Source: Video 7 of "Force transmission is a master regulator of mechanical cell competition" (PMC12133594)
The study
The authors grow together epithelial cells that differ in how strongly they adhere to one another, film the shared layers, measure forces and stresses, and ask how these differences affect what becomes of each population. The cells here are MDCK (dog kidney) cells: wild type (WT), and a line lacking the adhesion protein E-cadherin (E-cad KO), which still forms weaker junctions through cadherin 6.

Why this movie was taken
It is a close view of the boundary between the two populations in a living layer. Grey is phase contrast, showing all cells. Green is LifeAct-EGFP, an actin label expressed only by the E-cad KO cells; its strength varies from cell to cell. WT cells are unlabelled. The magenta line marks the interface. In phase contrast, a cell that has left the layer appears as a bright sphere. Single panel; one frame every 15 min, with a printed clock from 0.0 to 8.8 hours. Scale bar 50 µm. The caption does not state the substrate or whether this is a mixed culture or a collision assay.

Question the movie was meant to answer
Do cells leave the layer, and if so, from which population and where relative to the interface?

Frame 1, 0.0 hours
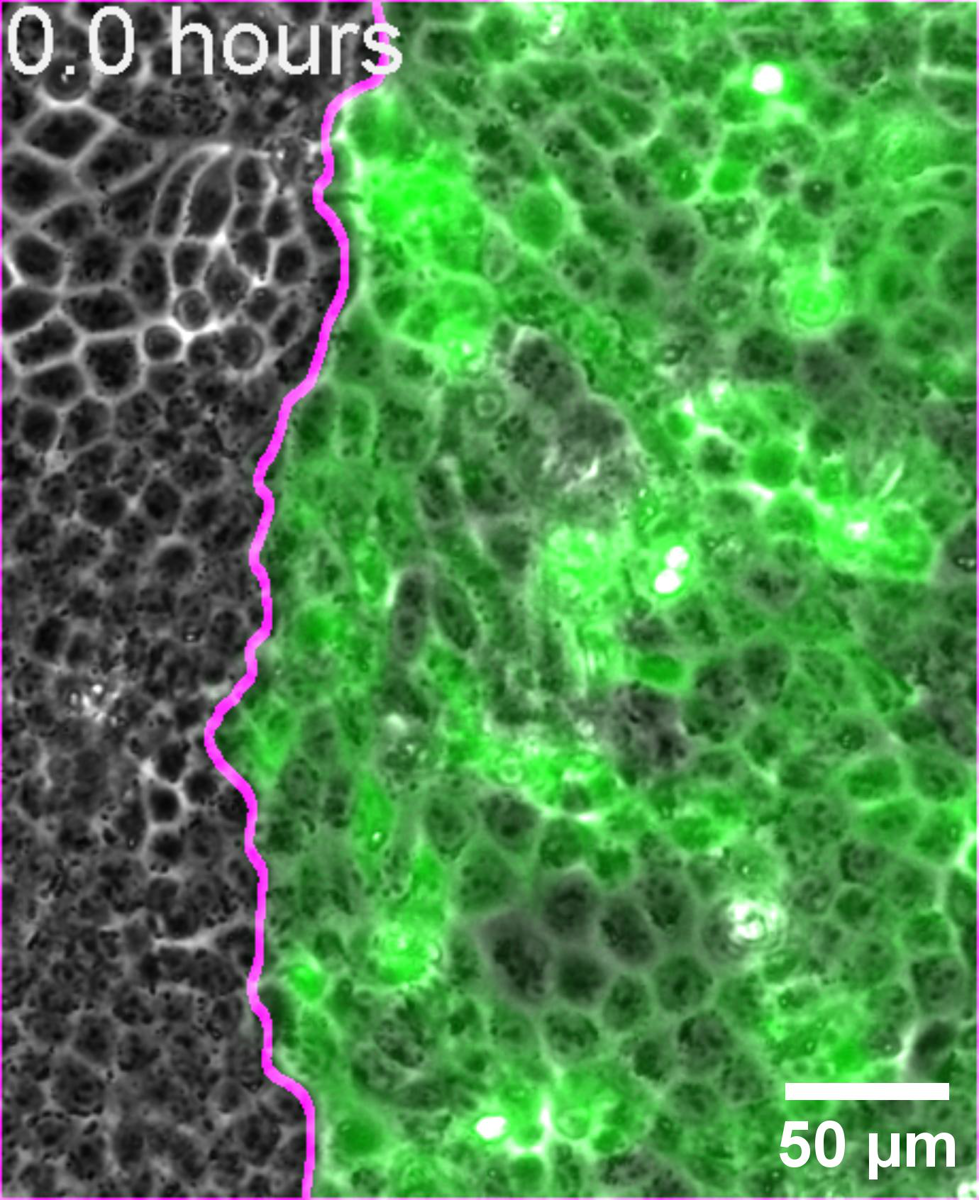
Two sheets of kidney epithelium meet here and compete for space in one continuous layer. In such sheets, E-cadherin on neighbouring cells binds across the junction and connects through catenins to contractile actomyosin, so each cell pulls on its neighbours and resists being pulled out. Crowded or dying cells are normally extruded while neighbours close beneath them, keeping the barrier intact. The E-cad KO cells hold on only through weaker cadherin 6 junctions, so the experiment asks whether this mismatch in adhesion decides who is expelled, and where.

At the start both populations are confluent and meet along an irregular front with no gap, so neither has visibly retreated. Most WT cells are small, compact and polygonal. The KO cells are more uneven: several within a few cell widths of the front are elongated roughly along it, perhaps from compression or shear, though shape alone cannot show stress. LifeAct varies widely, and its dim patches probably reflect low expression rather than WT cells.

A few bright, rounded bodies already sit in KO territory, roughly 50–150 µm from the front. They are probably extruded cells, but mitotic rounding can look similar, and one frame cannot show when or where they left.

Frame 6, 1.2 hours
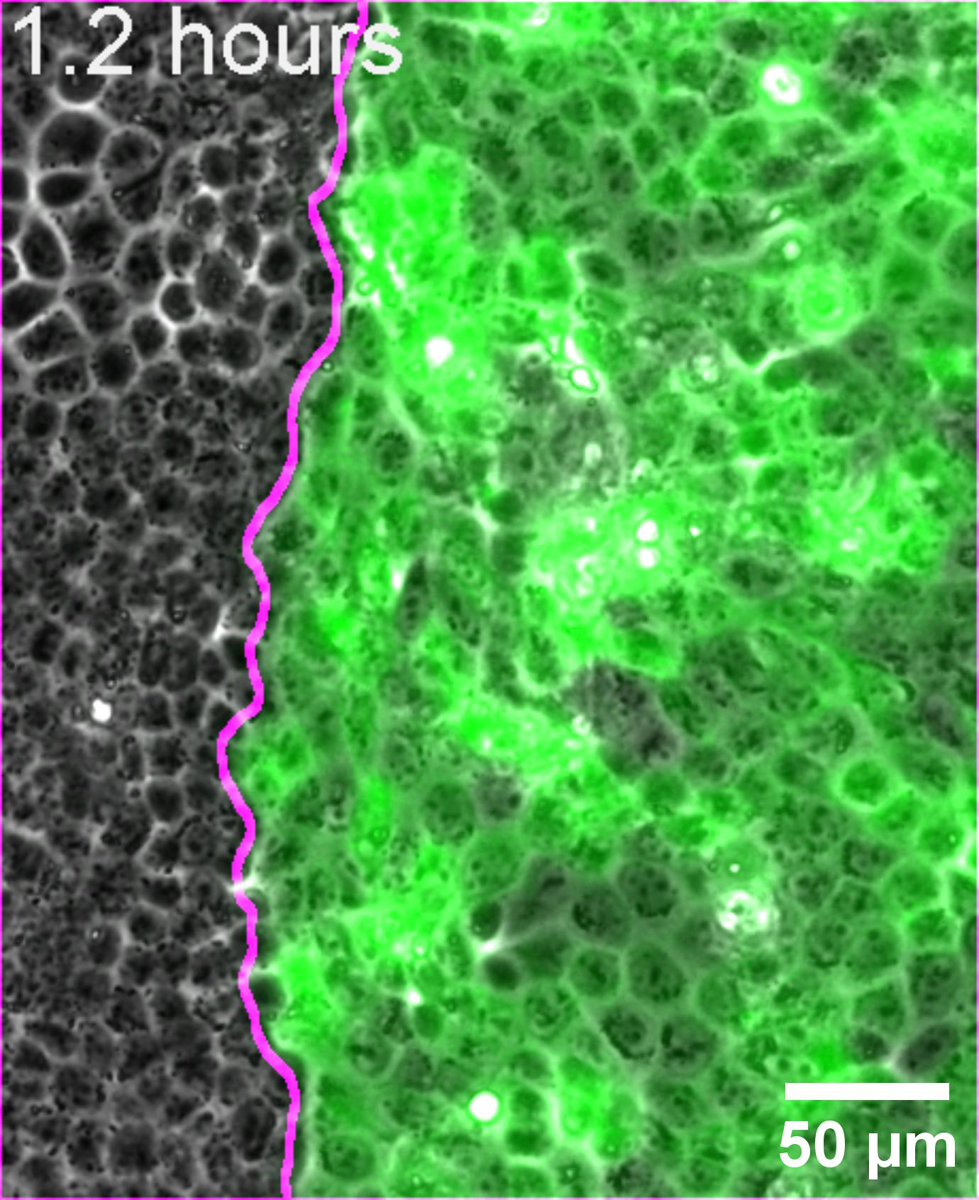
The KO layer appears to be expelling another cell close to the front. About 30–35 µm inside KO territory, a bright, uneven spot appears by 0.2 hours and condenses into a single bright sphere by 1.0–1.2 hours, with strong LifeAct around it. No gap opens beside it, so its neighbours are probably closing beneath it, though phase contrast cannot show the basal side. Whether it was squeezed out alive or was already dying remains open.

Most of the bright bodies present at the start, including the deeper pair, persist for over an hour without visibly dividing. That favours extruded cells lying on the layer over mitotic cells.

WT tissue is not entirely quiet: scattered granules about 40 µm from the front become one small, compact bright body by 0.5 hours, perhaps a dying cell or gathered debris. The front shifts only a few micrometres, in both directions, so KO loss has not yet become clear WT advance. The late, field-wide LifeAct brightening may be an imaging change rather than actin assembly.

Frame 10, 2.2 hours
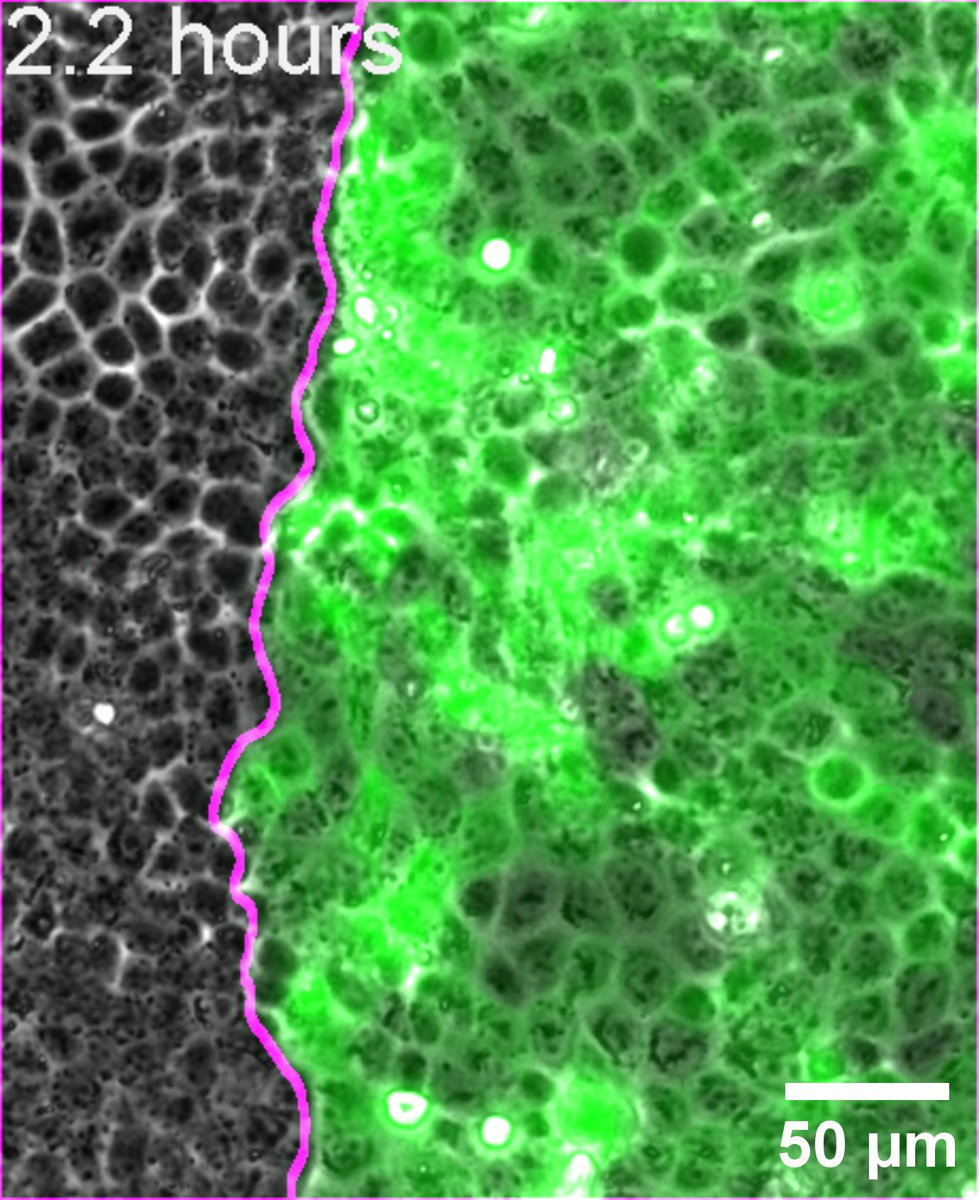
The KO layer is still shedding material, now right at its edge. Bright granular streaks there gather by about 2.0 hours into two compact bodies roughly 10 µm inside KO territory, with smaller vesicles beside them. Their small size suggests fragments of dying cells rather than whole live ones. Near the middle of the front, LifeAct-rich cells become edged by bright streaks at 2.2 hours. Further along, about 30 µm in, a KO cell that had carried little LifeAct gains a bright outline by 2.0 hours and turns bright and rounded at 2.2, which could be early extrusion or mitosis.

The sphere that formed earlier near the front has slid roughly 35 µm, and the deeper pair has drifted about 30 µm and turned. Cells held by junctions rarely move like this past their neighbours, so these bodies have probably detached and lie on the layer. The strong LifeAct patch stayed behind, so much of that signal belonged to cells beneath the sphere, not to the extruded cell.

WT tissue adds no clear new bodies. The front shifts by about 5–10 µm locally, WT forward in one stretch and KO in another, so neither side is yet winning.

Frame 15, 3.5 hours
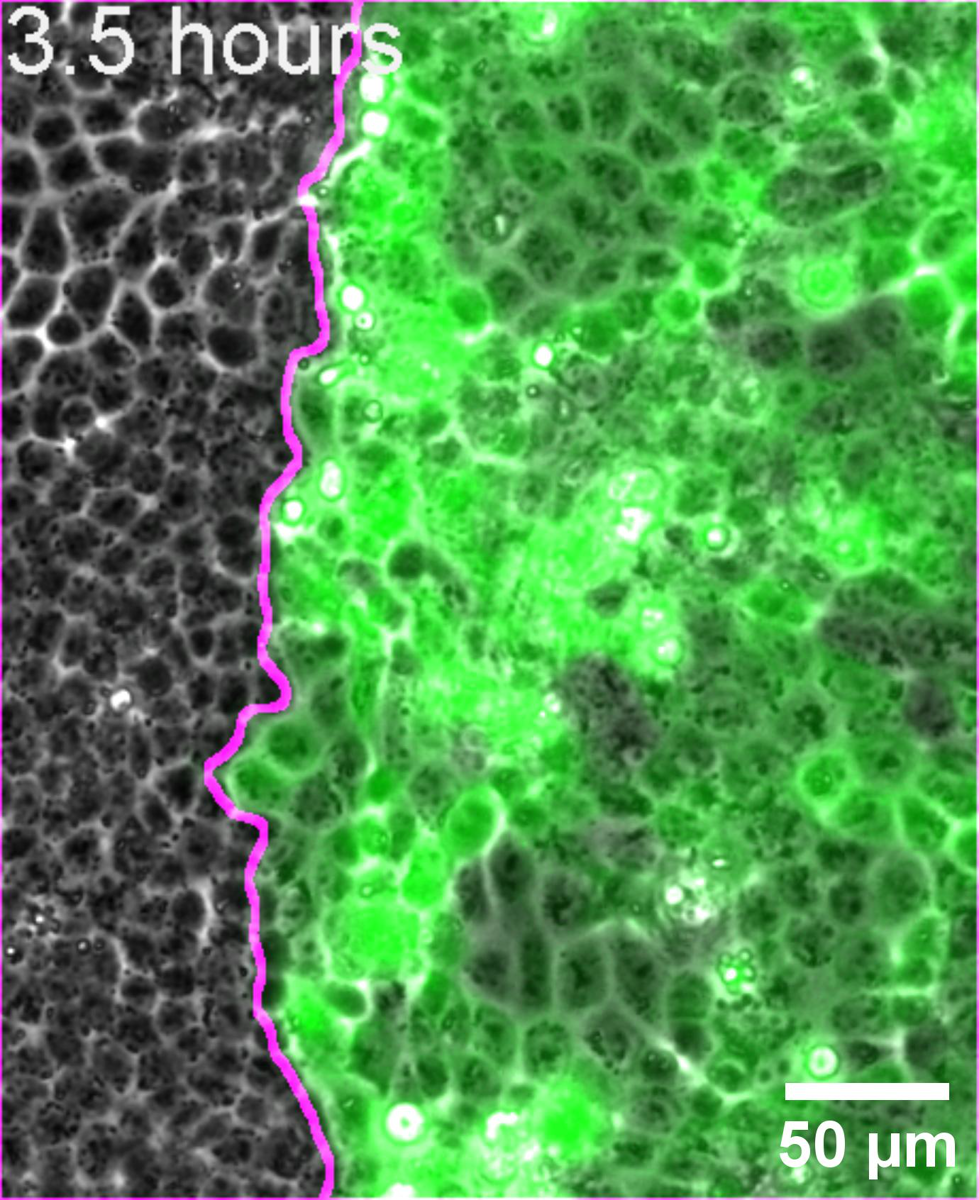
The KO population is losing cells fastest along its own edge, which sharpens the spatial bias. By 2.5 hours the bright streaks near the middle of the front have given way to rounded bodies. Two more bodies form further along, one by 2.5 hours and the other by 3.2, so by 3.5 hours a chain lies roughly 8–15 µm inside KO territory. Weakly joined KO cells probably fail where they bear load from WT neighbours, but stress is not measured here.

Loss also continues deeper. A sphere appears by 2.5 hours about 165 µm in, and a LifeAct-labelled cell breaks into vesicles nearby, suggesting apoptosis. About 115 µm in, a LifeAct-rich spot that looked flat at 3.2 hours holds an irregular, refractile body at 3.5, probably a cell starting to leave. The doubtful rounded cell noted at 2.2 hours never divides, favouring extrusion. One older sphere vanishes abruptly after 3.2 hours, as expected if it floated away.

KO cells still proliferate: two rounded cells, roughly 100–115 µm in, each appear to become a pair. WT adds no clear spheres, and the front shifts about 5–10 µm both ways, so shedding has not yet cost KO ground overall.

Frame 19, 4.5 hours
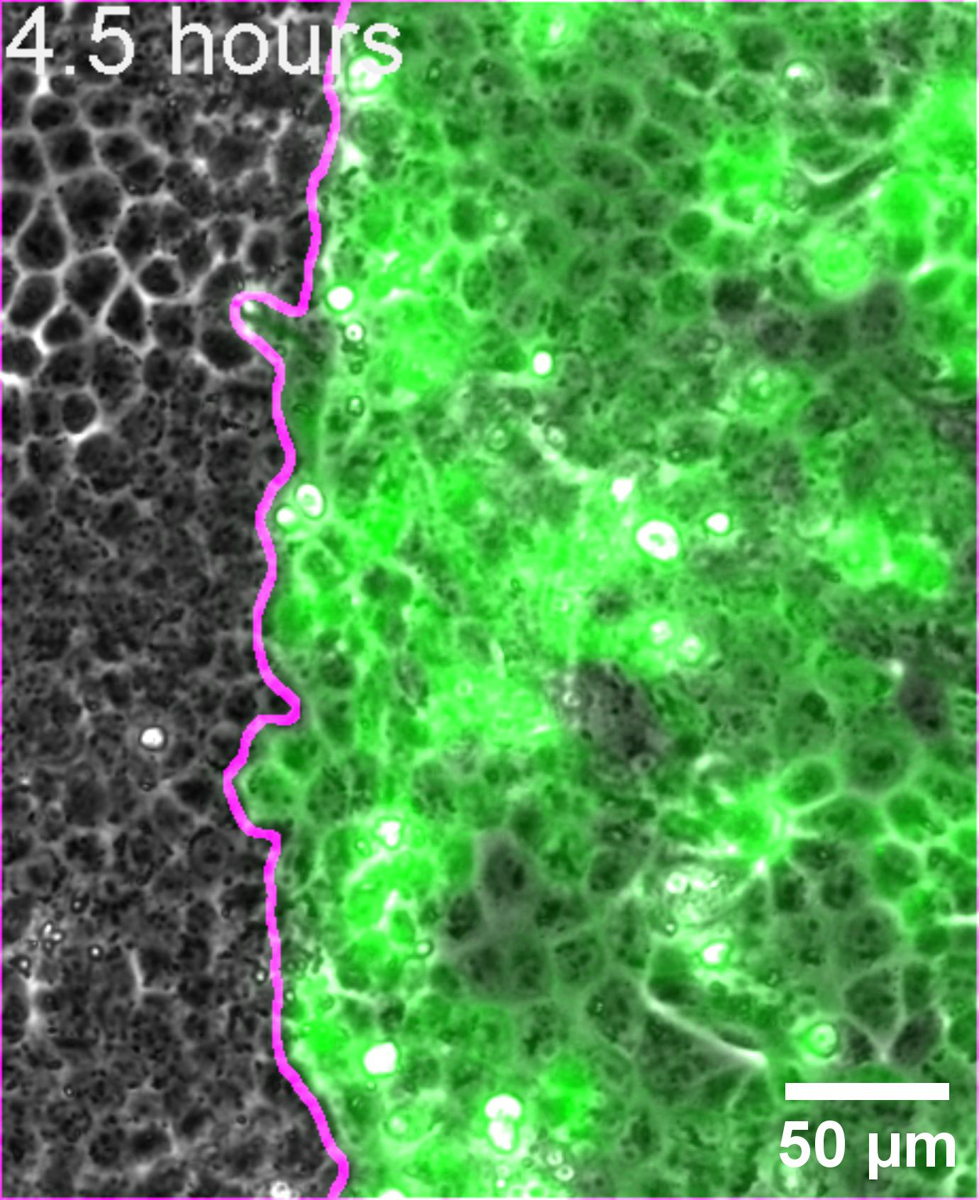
The KO layer keeps losing cells faster than WT, both near its edge and deeper. About 30 µm inside KO territory, a vesicle cluster seen at 3.8 hours compacts into one bright body by 4.2. Nearby, a LifeAct-rich patch breaks up around new bright bodies. The irregular body noted about 115 µm in becomes one large ringed body at 3.8 and stays single to 4.5, which favours a whole cell leaving over a fragment. The vesicular KO cell noted at 3.5 hours condenses by 3.8, then shifts back and forth, consistent with a dead cell lying loose. About 155 µm in, LifeAct-rich cells suddenly radiate from one point at 4.5 hours, perhaps neighbours closing around an extruding cell, but this is a single frame.

The small WT body rounds into a clear sphere by 3.8 hours and drifts, so WT loss is rare rather than absent.

KO cells still divide: an oval cell about 65 µm in appears to become two by 3.8 hours. WT gains 5–7 µm along much of one half of the front, while a narrow KO tongue, tipped by a bright fragment, reaches about 20 µm into WT elsewhere. The fragment may exaggerate that advance.

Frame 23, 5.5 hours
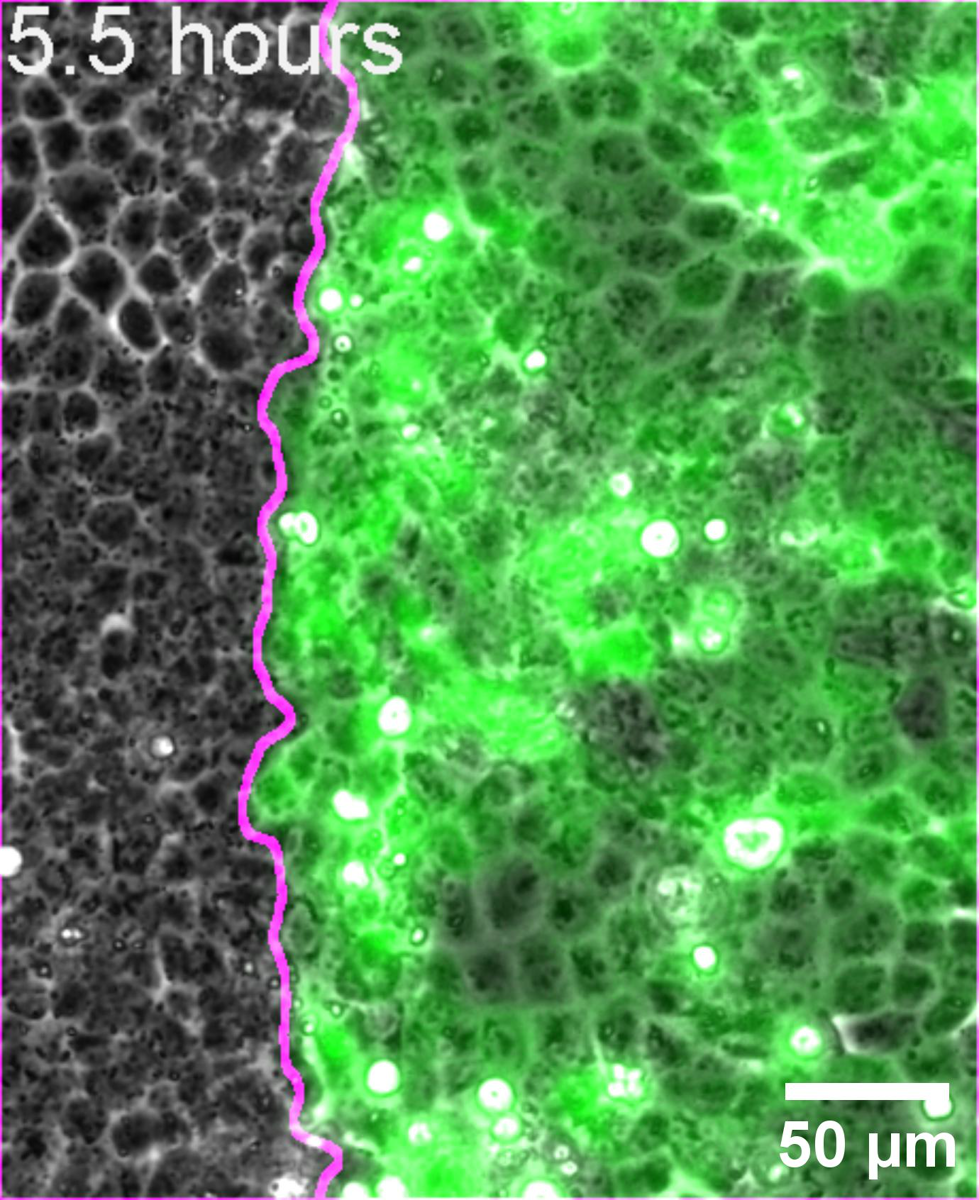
The KO layer keeps expelling whole cells, and the radiating pattern noted at 4.5 hours proves informative. About 155 µm inside KO territory, a blebbing cluster rises at its centre by 4.8 hours and coalesces into one large bright body by 5.2. This supports neighbours converging around a departing cell. In MDCK sheets, neighbours close such sites with both basal lamellipodia and contractile actomyosin cables (PMC7810754); this view cannot tell which acts here. Blebbing suggests apoptosis but is not proof. The ringed body about 120 µm in becomes a smooth sphere by 5.0, and another cell breaks into small bright lobes about 100 µm in.

Nearer the front, the LifeAct-rich patch resolves into a row of three bright bodies 25–35 µm inside KO territory, and two more appear further along and drift. KO loss therefore clusters near the interface without being confined to the first row.

The earlier KO "tongue" was mostly a drifting fragment: the traced bulge follows it, then disappears by 5.2 hours. Elsewhere the front wavers by a few micrometres. WT gains one bright body at the field edge, of uncertain origin, and an unlabelled vesicular cluster, partly cut off by the field, grows about 15 µm from the front, perhaps a dying WT cell.

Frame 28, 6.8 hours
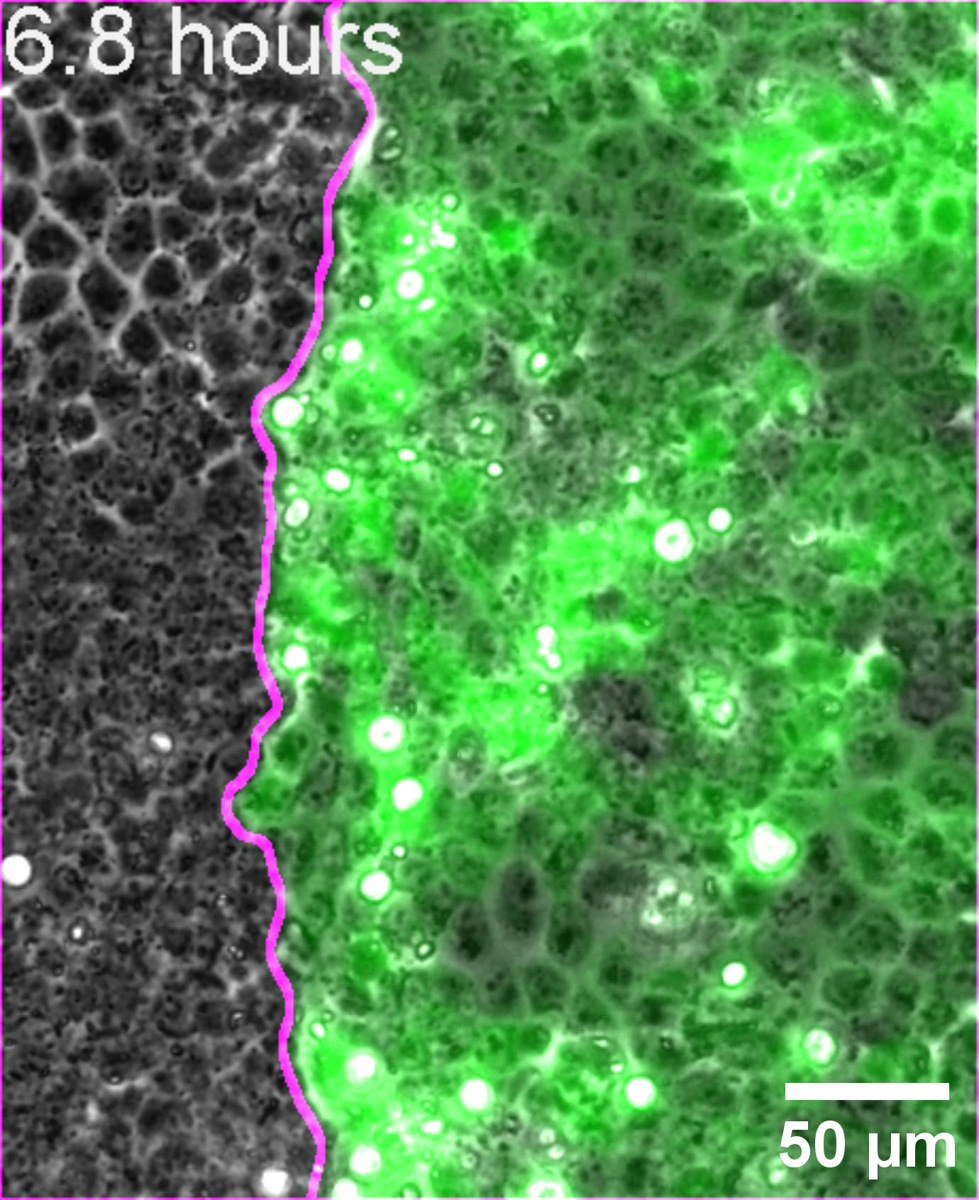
The KO layer keeps expelling cells within its first few rows. Beside the front, a smooth, elongated patch appears at 5.8 hours, and two bright bodies take its place at 6.0, merging by 6.2 into one sphere roughly 10 µm inside KO territory. About 28 µm in, a LifeAct-rich KO cell still looks whole at 6.2 but lies beneath a cluster of small fragments by 6.5. Breakup within about 15 minutes suggests apoptosis, though no death marker is shown. Loss also continues deeper: about 85 µm in, LifeAct narrows to an intense band at 6.0, then a two-lobed bright body appears beside it, perhaps as actomyosin contracts around a departing cell.

The lobed cell noted about 100 µm in condenses by 5.8, and the large body near 155 µm compacts. Another body drifts tens of micrometres and vanishes after 6.0, so counting only what remains underestimates loss.

WT tissue also appears to lose a cell beside the front: the unlabelled vesicular cluster at the field edge becomes one bright sphere by 5.8 hours and stays undivided, roughly 15 µm into WT. The front shifts about 5 µm both ways, so surviving KO cells still hold their ground.

